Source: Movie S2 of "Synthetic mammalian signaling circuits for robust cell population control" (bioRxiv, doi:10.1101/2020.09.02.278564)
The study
The authors engineer hamster CHO-K1 cells to make and sense the plant hormone auxin as a shared density signal, and compare circuit designs that link auxin to cell survival in long cultures.

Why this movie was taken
It follows one clonal line, PC1, under three drug conditions. Cells make auxin (NAA) from the added precursor NAM. Auxin triggers degradation of a blasticidin-resistance protein (tagged mCherry) and of iCasp9, a death-inducing caspase (tagged mGFP) activated by AP1903. Left, "Uncontrolled growth": 100 µM NAM only. Middle, "Negative feedback": NAM plus 50 µg/ml blasticidin. Right, "Paradoxical feedback": NAM, blasticidin and 50 nM AP1903. Greyscale images, apparently fluorescence; the channel and the seeding density of each panel are not stated. Time-lapse microscopy, 20x objective, hourly imaging, medium partly replaced every 12 h. The printed clock is in days, 4.9 to 42.2 in the usable frames. Scale bar 200 µm.

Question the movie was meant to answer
How does cell density change over weeks of continuous culture in each condition, and do the three conditions differ?

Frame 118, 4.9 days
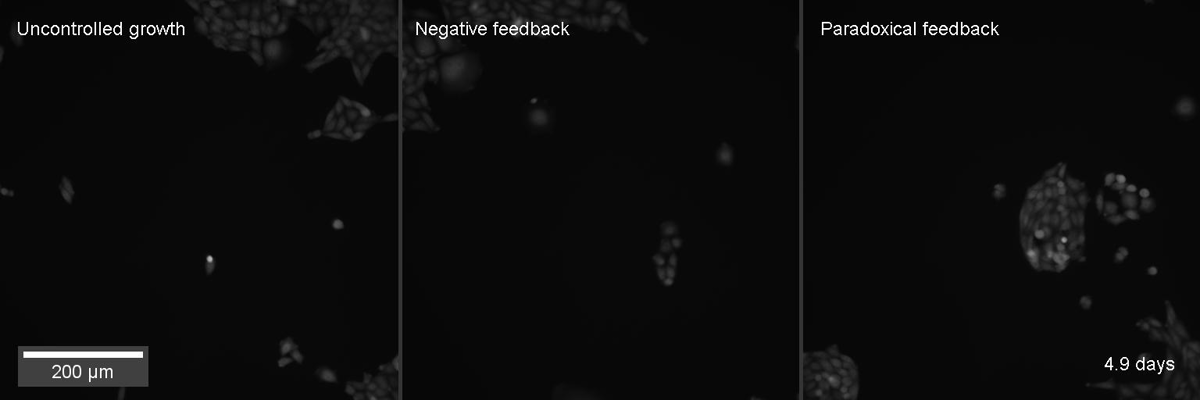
These CHO-K1 cells carry a synthetic quorum circuit that ties survival to crowding. Every cell converts NAM to the diffusible auxin NAA, so auxin should rise with density, while the partial medium changes dilute it. In auxin-degron systems generally, auxin bridges the receptor TIR1 to a tagged protein, which is ubiquitinated and destroyed by the proteasome. Here the targets are blasticidin resistance and iCasp9. With blasticidin, crowded cells should lose resistance and die as translation stops, but a cell that no longer senses auxin would keep its resistance and gain an advantage. AP1903 adds a counterweight: a cell with little auxin, or deaf to it, retains iCasp9, which the drug dimerises to trigger apoptosis. The cost is that sparse cells are also at risk. The movie tests how long each design holds density.

At 4.9 days all three populations are sparse, growing as islands of flattened, adherent cells separated by bare substrate, probably clones expanding from few founders. Auxin is therefore presumably low. Under paradoxical feedback, bright rounded cells sit in and beside the largest central island; they could be dying through iCasp9 or dividing, and one frame cannot tell. Since seeding densities are not given, differences between conditions mean little yet.

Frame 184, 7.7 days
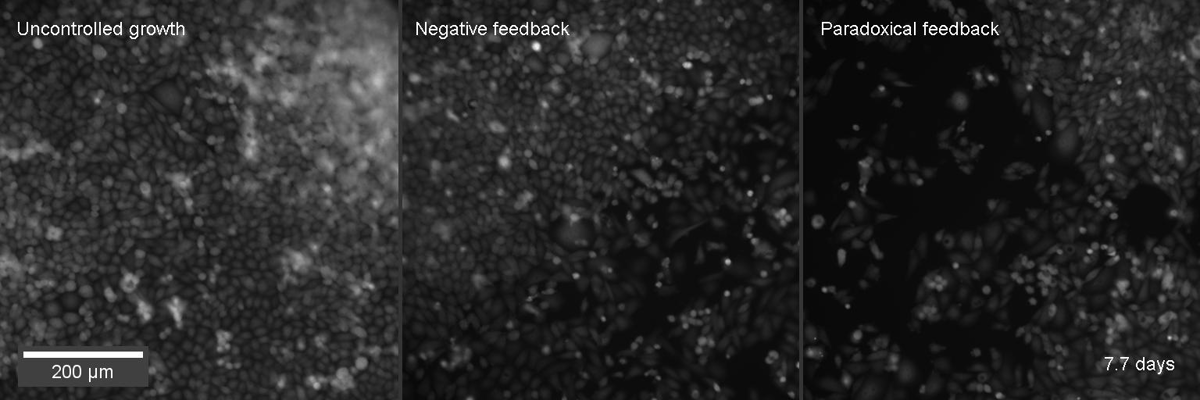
With NAM alone, the cells divide without any circuit penalty: scattered cells and islands merge by about 7.2 days, then the crowded region piles into a hazy multilayer. A rise from sparse cover to confluence in under three days fits a few CHO doublings, although isolated cells settling between islands probably helped. Auxin is presumably climbing here too, but without blasticidin or AP1903, losing the degron proteins costs nothing.

With blasticidin, cells also expand into a broad sheet, so resistance was sufficient during sparse growth. By 7.7 days gaps and small bright rounded cells remain, and there is less piling; auxin-driven loss of resistance may be starting, but slower filling would look similar.

With AP1903 added, growth still outpaces loss: the islands spread and join, so the early rounded cells did not signal collapse. Much ground stays bare, with few cells on it, consistent with iCasp9 killing at low auxin, though uneven seeding could also explain this.

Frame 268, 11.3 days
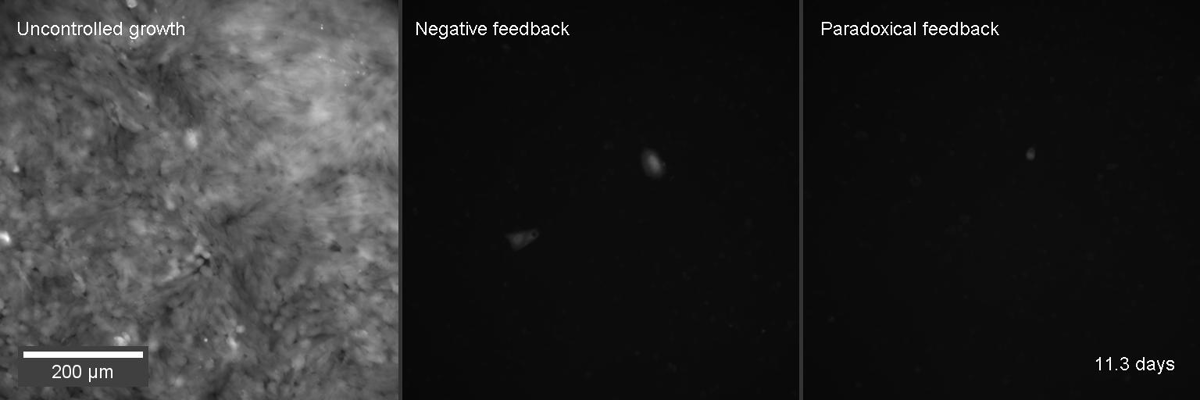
Both blasticidin populations crash after crowding, as delayed negative feedback would predict. Accumulated auxin probably strips resistance, translation stops, and cells keep dying until medium changes dilute the auxin, so density overshoots and then falls far too low. The negative-feedback sheet breaks into rounded, detaching cells by 8.2–8.9 days and is nearly gone by 9.4, which supports the gaps at 7.7 days as early loss of resistance.

Under paradoxical feedback, cells were still filling bare ground around 8.2 days, weakening iCasp9 killing as its explanation. They then round up and vanish mostly between 8.9 and 10.6 days. The lag may reflect later crowding; iCasp9 could also contribute once auxin falls. Two spread cells persist under negative feedback, possible founders or arrested survivors; under paradoxical feedback only a small remnant is visible, though this field is not the whole well.

With NAM alone, cells thicken into swirling, aligned multilayers, so auxin production and crowding alone do not cause the collapse.

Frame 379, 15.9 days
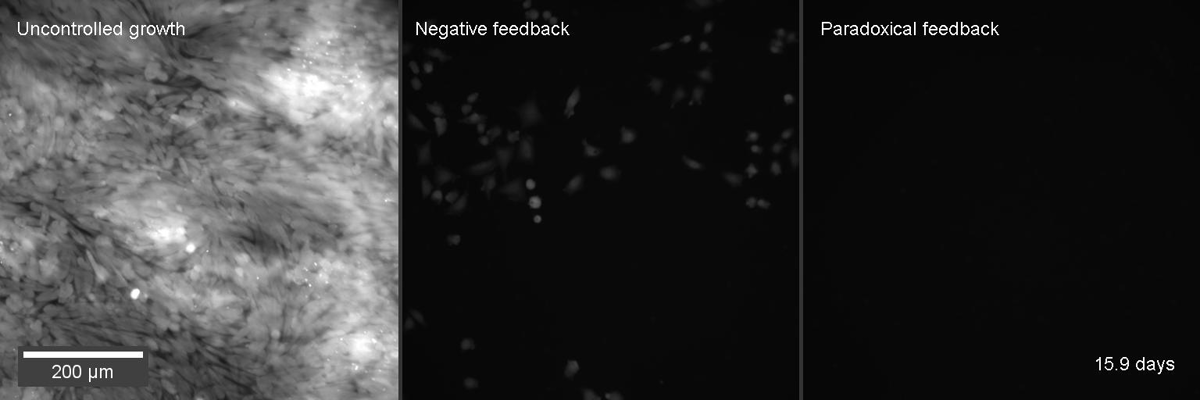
The blasticidin-only population is regrowing, but not from the cells left in view. Both spread survivors are gone by 12.8 days, one after shrinking, so my suggestion that they were founders was wrong. A few spindle-shaped cells enter from one side from about 13.4 days, and at 13.8 a single cell settles on bare ground and becomes a pair by 14.0, so at least one newcomer probably divides at once. Dozens are scattered across the field by 15.9. CHO cells would manage only two or three doublings after 14.3 days, so many probably crawled or resettled from surviving colonies elsewhere in the well; the view also moves by about 160 µm near 15.2 days and brings some in. Medium changes have presumably diluted the auxin, letting survivors rebuild blasticidin resistance. Auxin-deaf mutants would also regrow; whether crowding kills this population again should help separate the two.

With AP1903, the remnant rounds to a speck, drifts as loose material does and is gone by 12.6 days, and no recovery follows. Low auxin should stabilise iCasp9, which may kill sparse survivors, though recolonisation could simply be late here.

With NAM alone, the aligned multilayer persists and keeps rearranging, with brighter, probably thicker mounds.

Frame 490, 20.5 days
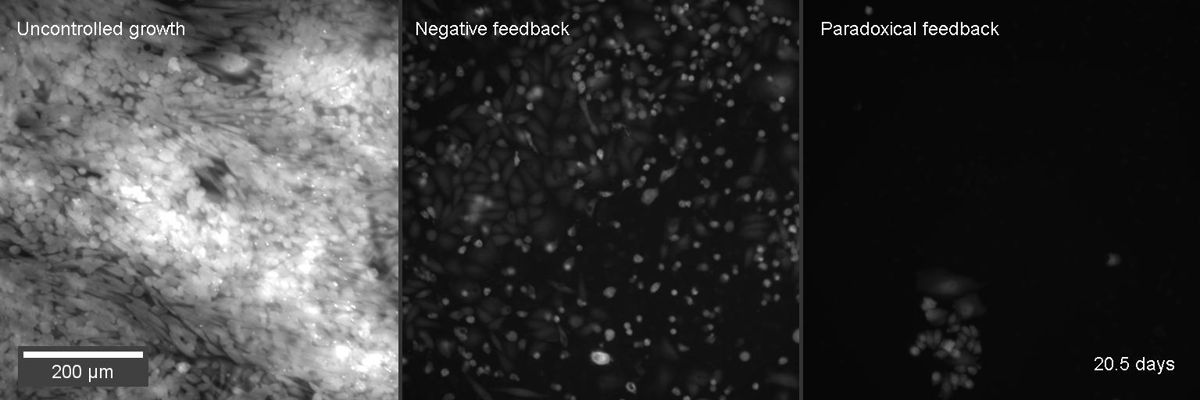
The blasticidin-only population overshoots a second time. Its scattered cells close most of the remaining gaps between 17.6 and 18.6 days and are densely packed by 19.0. Rounded cells increase by 19.7, and by 20.5 much of the sheet has broken up, leaving bare ground and a thinner but intact patch on one side. Death within two days of recrowding argues that most regrown cells still sense auxin, rather than being auxin-deaf mutants. The return about 11 days after the first crash fits delayed negative feedback cycling through auxin build-up, lost resistance and dilution.

With AP1903, recovery was late, so iCasp9 did not eradicate the population. A tight clump of a few cells lands on bare ground, well inside the field, between 17.6 and 17.7 days, just as the plate has been moved, so it was probably dislodged from a surviving colony elsewhere. It flattens into about eight cells by 18.2 and grows into a compact colony of a few dozen, with larger flat cells along one edge. Growth from so few cells implies tolerable iCasp9 activity; escape mutants remain possible.

With NAM alone, the multilayer persists, with more rounded cells piled on it and a small gap opening, perhaps through tension.

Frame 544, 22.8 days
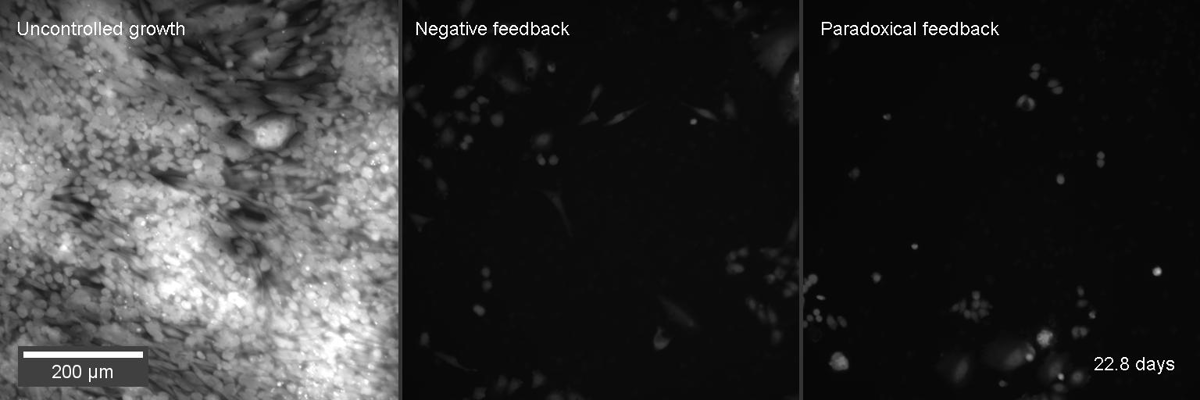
The blasticidin-only population finishes its second crash, and its trough is shallower than the first. The patch left intact at 20.5 days thins by 20.9 and is mostly gone by 21.3, so the kill reached nearly the whole field within about a day. About fifty spindle-shaped and spread cells remain, where the first crash left almost none, and by 22.8 small clusters of compact cells sit among them, suggesting regrowth from local survivors once medium changes dilute the auxin. Cells that crawled in, or partial resistance, could also contribute.

With AP1903, the population grows slowly and begins to occupy new ground. Repeated shifts of the field carry most of the compact colony out of view, but its small, close-packed cells reappear at 21.3–21.7 and 22.4–22.7 days, so it has not dispersed. Several large flattened cells spread along its edge from about 21.0 days; one retracts abruptly at 22.7 and is gone by 22.8, probably dying. Small groups appear beside them, and one set of about four becomes a rosette of seven or more, showing local division. With part of the colony unseen, iCasp9 losses cannot be judged.

With NAM alone, the multilayer persists but opens more gaps, possibly from contraction or local death. A very large cell or cyst-like body stands in one gap.

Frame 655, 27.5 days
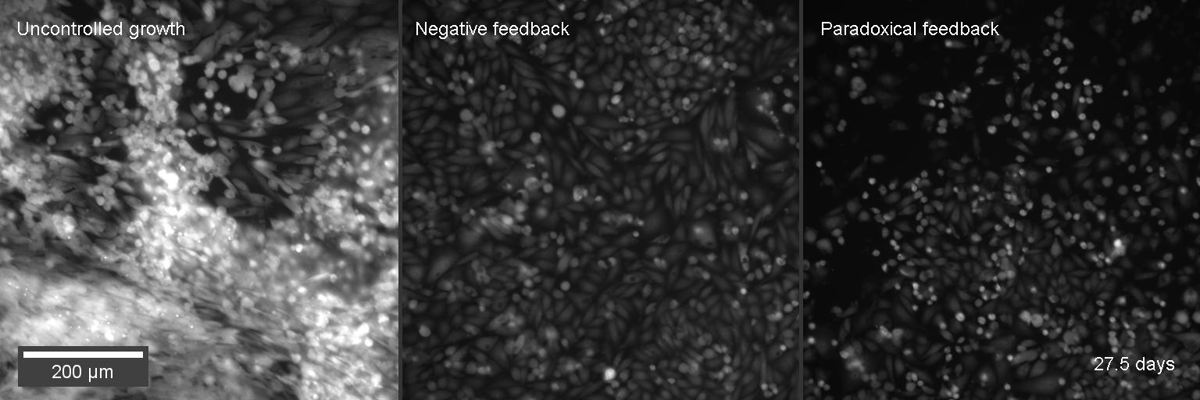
The blasticidin-only population rebounds a third time, now clearly from cells left in the field. Its spindle-shaped survivors and small clusters multiply and spread, and nearly cover the ground by 25.1 days, at first as a looser layer of elongated cells. It then packs from about 370 cells in view to about 575 by 27.1. Rounded cells accumulate from about 26.6 days, yet the sheet still holds at 27.5. That is not yet evidence of resistance: it has only just reached the packing that the second sheet held for about a day and a half before it failed, so auxin may still be accumulating.

With AP1903, small colonies expand in place and merge by 25.9 days, from about 70 cells in view at 23.0 to about 420 at 27.6. That is some two and a half doublings in four and a half days, slower than CHO cells can manage, so division outpaces losses, perhaps partly to iCasp9. Rising auxin probably helps by degrading iCasp9. From 26.7 days many cells round up and the island loosens, with ground still bare, suggesting auxin is now costing them blasticidin resistance; mitosis probably explains only some.

With NAM alone, the multilayer tears open around thick mounds, with spindle cells spanning the gaps, probably through contraction or detachment. The cyst-like body is gone by 24.4 days.

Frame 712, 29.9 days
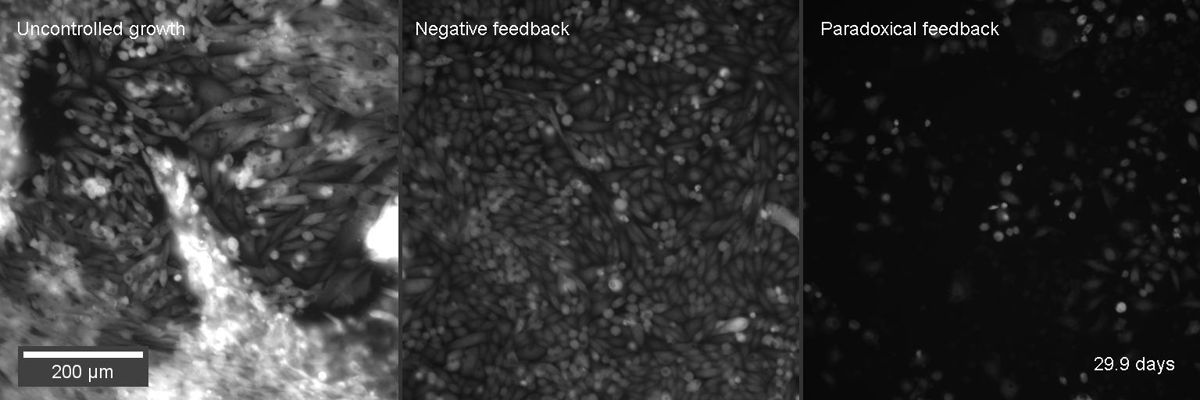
The blasticidin-only population has stopped cycling for now. Its sheet stays confluent and tightly packed through 29.9 days, about three days after reaching the packing at which the second sheet failed within about two. The rounded cells at 26.6–27.5 days therefore did not herald a crash. Escape variants that ignore auxin, make less of it or express more resistance were probably enriched by the two kills; damped feedback remains possible.

With AP1903, the population crashes again, confirming that the earlier loosening was the start of death. Cells round up, the island thins through 28.6 days, and cells in view fall by more than half, from about 420 to about 200 by 29.1. That is consistent with these cells still sensing auxin and losing blasticidin resistance. Roughly 150 cells remain, many dim and spread, where the first crash left almost none; iCasp9 may add to the losses as auxin falls.

With NAM alone, spindle-shaped cells recolonise the tears by migration and probably division, while the thick mound narrows to a ridge, probably by contraction or shedding. Unpenalised growth thus repairs local losses.

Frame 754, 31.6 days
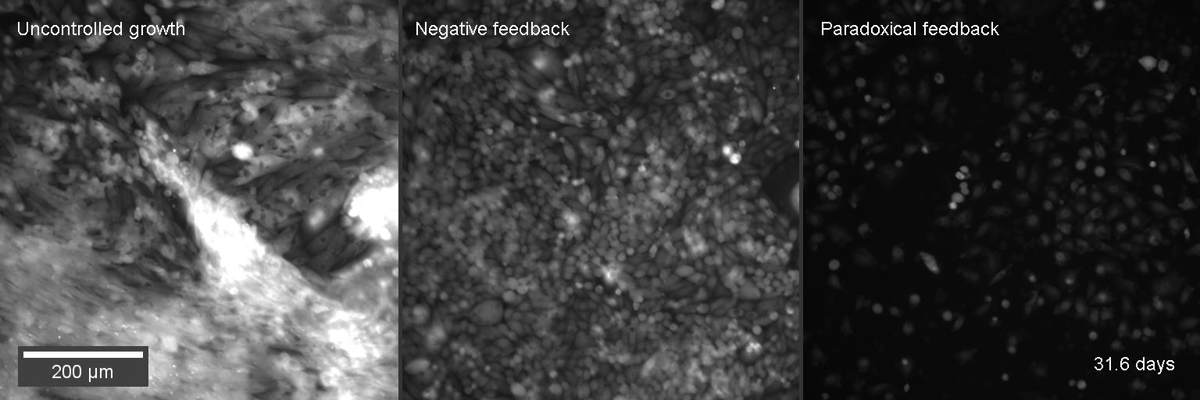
With AP1903, the population rebounds almost at once from its second crash. The survivors spread, multiply and scatter over formerly bare ground, and by 31.6 days about 250 mostly separate cells occupy the field. Recovery took about a week to become visible last time, so a larger surviving pool probably shortened the trough. Medium changes have presumably diluted auxin enough to restore blasticidin resistance. Growth at such low density means iCasp9 killing is weak here, or that cells with less iCasp9 activity have been selected, so its suggested part in the crash looks less likely. In other iCasp9 cells, repeated rounds of dimeriser did enrich survivors with low iCasp9 (PMC8748834).

The blasticidin-only sheet not only survives but tightens, its cells becoming smaller and rounder, with some piling on top. Surviving more than six days past near-confluence strengthens the case for escape from auxin-triggered death over damped feedback.

With NAM alone, spindle-shaped and spreading cells nearly close the tears around the persistent ridge, continuing the unpenalised repair.

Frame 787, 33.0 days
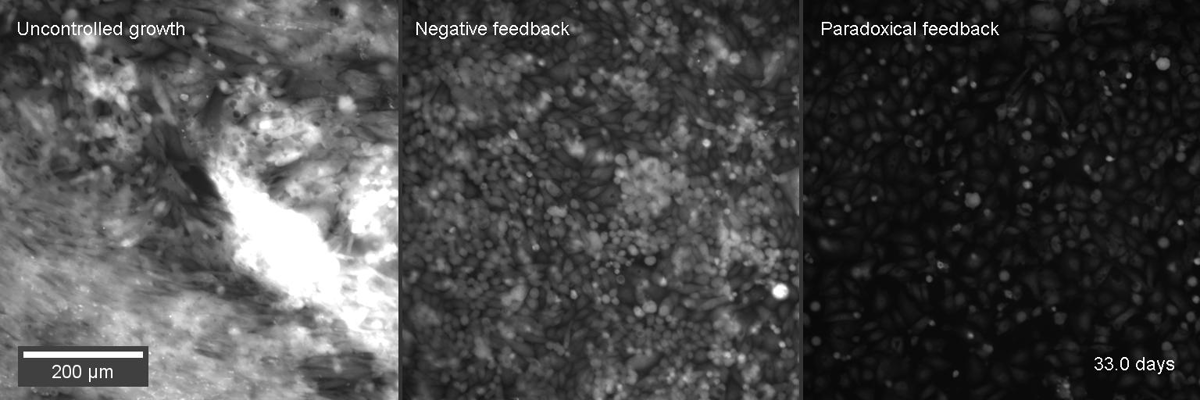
With AP1903, the population fills its bare ground and now approaches confluence. Scattered cells multiply and spread into the large open patch, which is mostly covered by about 32.3 days, leaving only narrow gaps by 33.0. One or two CHO doublings plus migration could account for this. The cells have now passed the cover at which their second crash began, yet most stay flat, with only scattered rounded cells. Auxin may simply not have accumulated yet, or selected cells may be less sensitive to it; the next few days should help separate these. Rising auxin should also be degrading iCasp9, easing that threat.

The blasticidin-only sheet remains confluent nearly eight days after approaching confluence, with small cells heaping into clumps, so escape remains likely.

With NAM alone, the ridge withdraws its thin end and gathers into a thick mound, while gaps reopen along its flank. This favours contraction over shedding, since the mass compacts rather than disappears.

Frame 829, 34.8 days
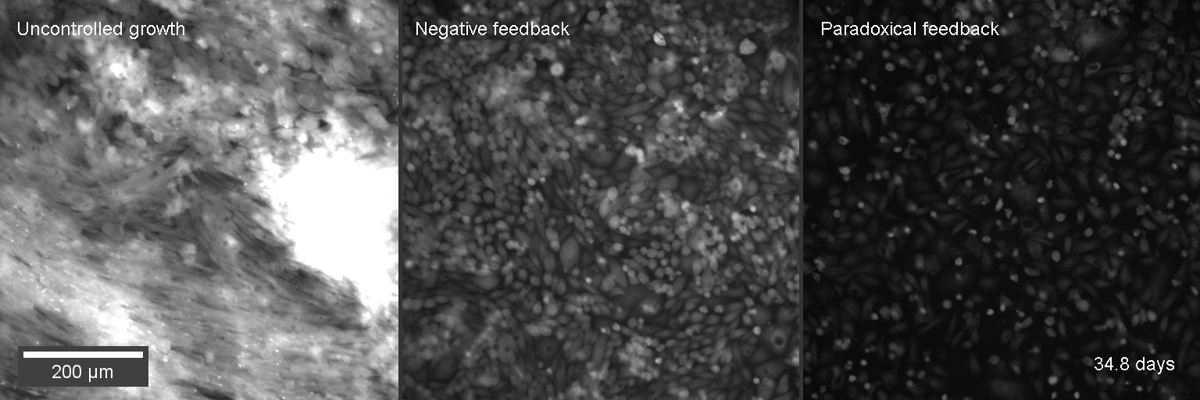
With AP1903, the population stops filling in and begins to show stress, without crashing yet. Flat cells dominate until about 33.9 days. Small, bright rounded cells then multiply across the field by 34.2–34.4, and by 34.8 many neighbours are narrower, with dark gaps between them. Auxin has probably risen enough to cost some cells blasticidin resistance; mitosis could explain some rounding, but not the wider gaps. Rounding came before the last crash too, so this could be a third crash starting, or deaths now roughly balancing divisions.

The blasticidin-only sheet loosens without opening: its central heap disperses by about 33.9 days, and more elongated cells and a few large, flat ones appear. Piled cells may have detached or respread, so some cells could still be auxin-sensitive, but confluence almost ten days on keeps escape the likelier explanation.

With NAM alone, the mound pulls into a broader, blunter mass, while spindle-shaped cells close the gaps along its flank and align, continuing contraction and repair.

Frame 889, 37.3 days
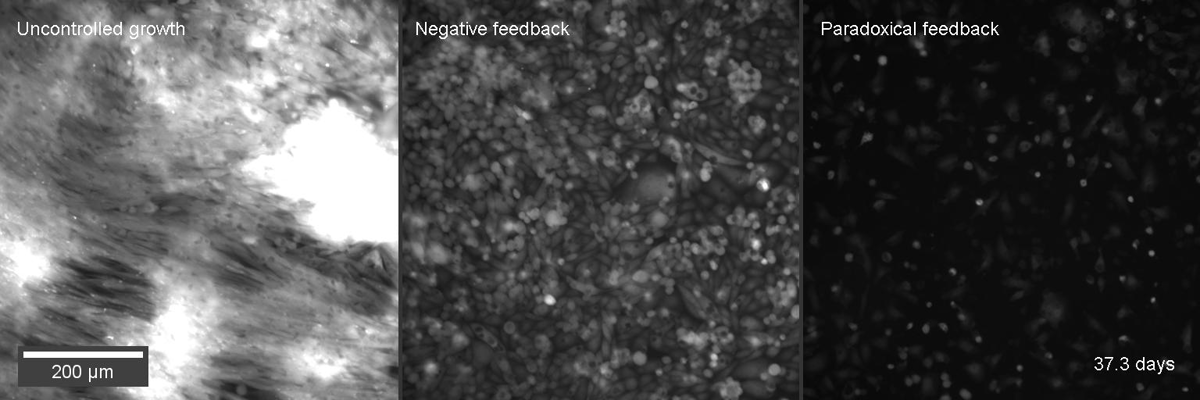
With AP1903, the population goes through a third decline, so the rounding at 34.8 days marked net loss, not deaths balanced by divisions. Rounded cells stay prominent through about 35.6 days while flat neighbours thin out, and by 36.5–37.3 mostly separate cells remain on bare ground. Most of these cells therefore probably still sense auxin and lose blasticidin resistance when crowded. The loss is spread over more than two days, from about 450 cells in view to about 245. That is a somewhat fuller trough than the second, which fell below 180, and far fuller than the first; dim, spread cells are among those left. This fits damped oscillation, though partly resistant variants could also soften the fall; how many of the small bright cells are viable is unclear.

The blasticidin-only sheet stays confluent about twelve days on, with clumps of rounded cells and a large dome-like body, perhaps a giant cell or fluid-filled blister. Continued cover further favours escape.

With NAM alone, the mound draws in its lower end by about 36 days and then holds, while new thick mounds rise elsewhere between thinner bands of aligned spindle cells, probably through contraction plus continued growth.

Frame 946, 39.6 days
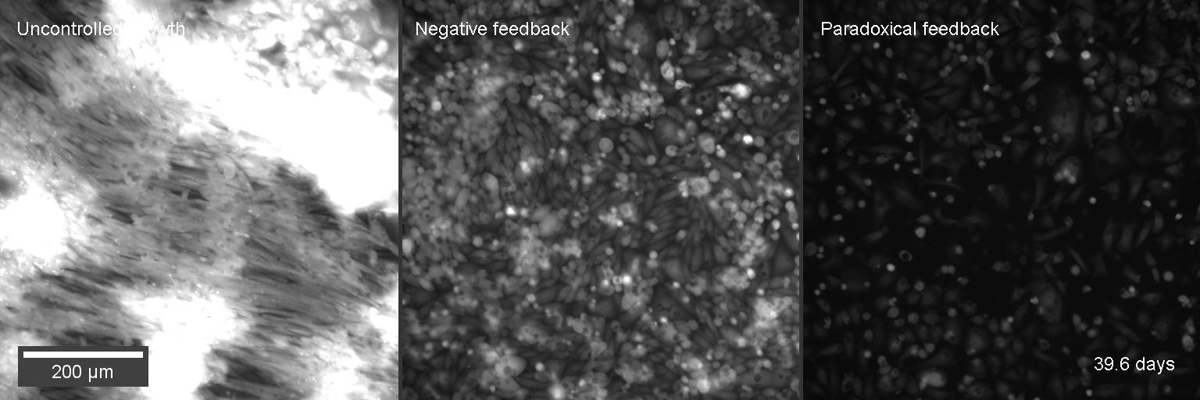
With AP1903, the population turns around from its third decline without first falling to a near-empty trough. Spread cells gradually become more numerous, and by 39.6 days they form loose patches of neighbours toward the edges while the centre stays thin. Medium changes have probably diluted auxin enough to restore blasticidin resistance. The gain looks smaller than the two or three doublings CHO cells could manage in this time, so death, perhaps partly through iCasp9, or slow recovery from translation stress probably still offsets division. The shallower swing supports damped oscillation, though partly resistant variants remain possible.

The blasticidin-only sheet stays confluent over fourteen days on, with more rounded cells piled over flat, aligned ones, so escape still looks likely. The dome-like body is gone by 37.7 days, perhaps a collapsed blister or a detached giant cell.

With NAM alone, the mound did not stay put: it joins thickening tissue into a broad diagonal ridge by about 38.9 days, probably through continued growth and contraction, with aligned spindle cells stretched between it and the other mounds.

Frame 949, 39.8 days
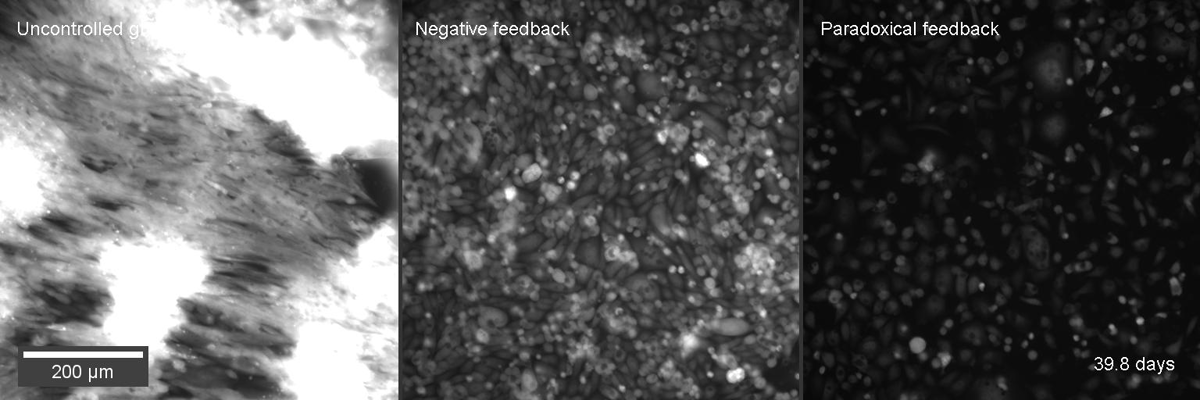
All three populations are essentially holding their state over these few hours, less than half a CHO doubling, so little net growth is expected. The whole field shifts at 39.8 days, so changes near its edges cannot be read as growth or migration.

With AP1903, the cells remain mostly separate. The fuller cover toward one side is probably tissue brought into view, so it does not show faster recovery. A giant, flattened cell looks more compact and brighter, perhaps retracting under blasticidin stress, though focus could contribute.

The blasticidin-only sheet stays confluent, with rounded cells still piled above flat, aligned neighbours. No new death wave begins, consistent with the proposed escape.

With NAM alone, the thick ridge and mounds persist, with aligned spindle cells still stretched between them. A small bare space beside the ridge looks wider, and its spanning cells are fewer, which would fit contractile pulling, but the shift exposes part of it.

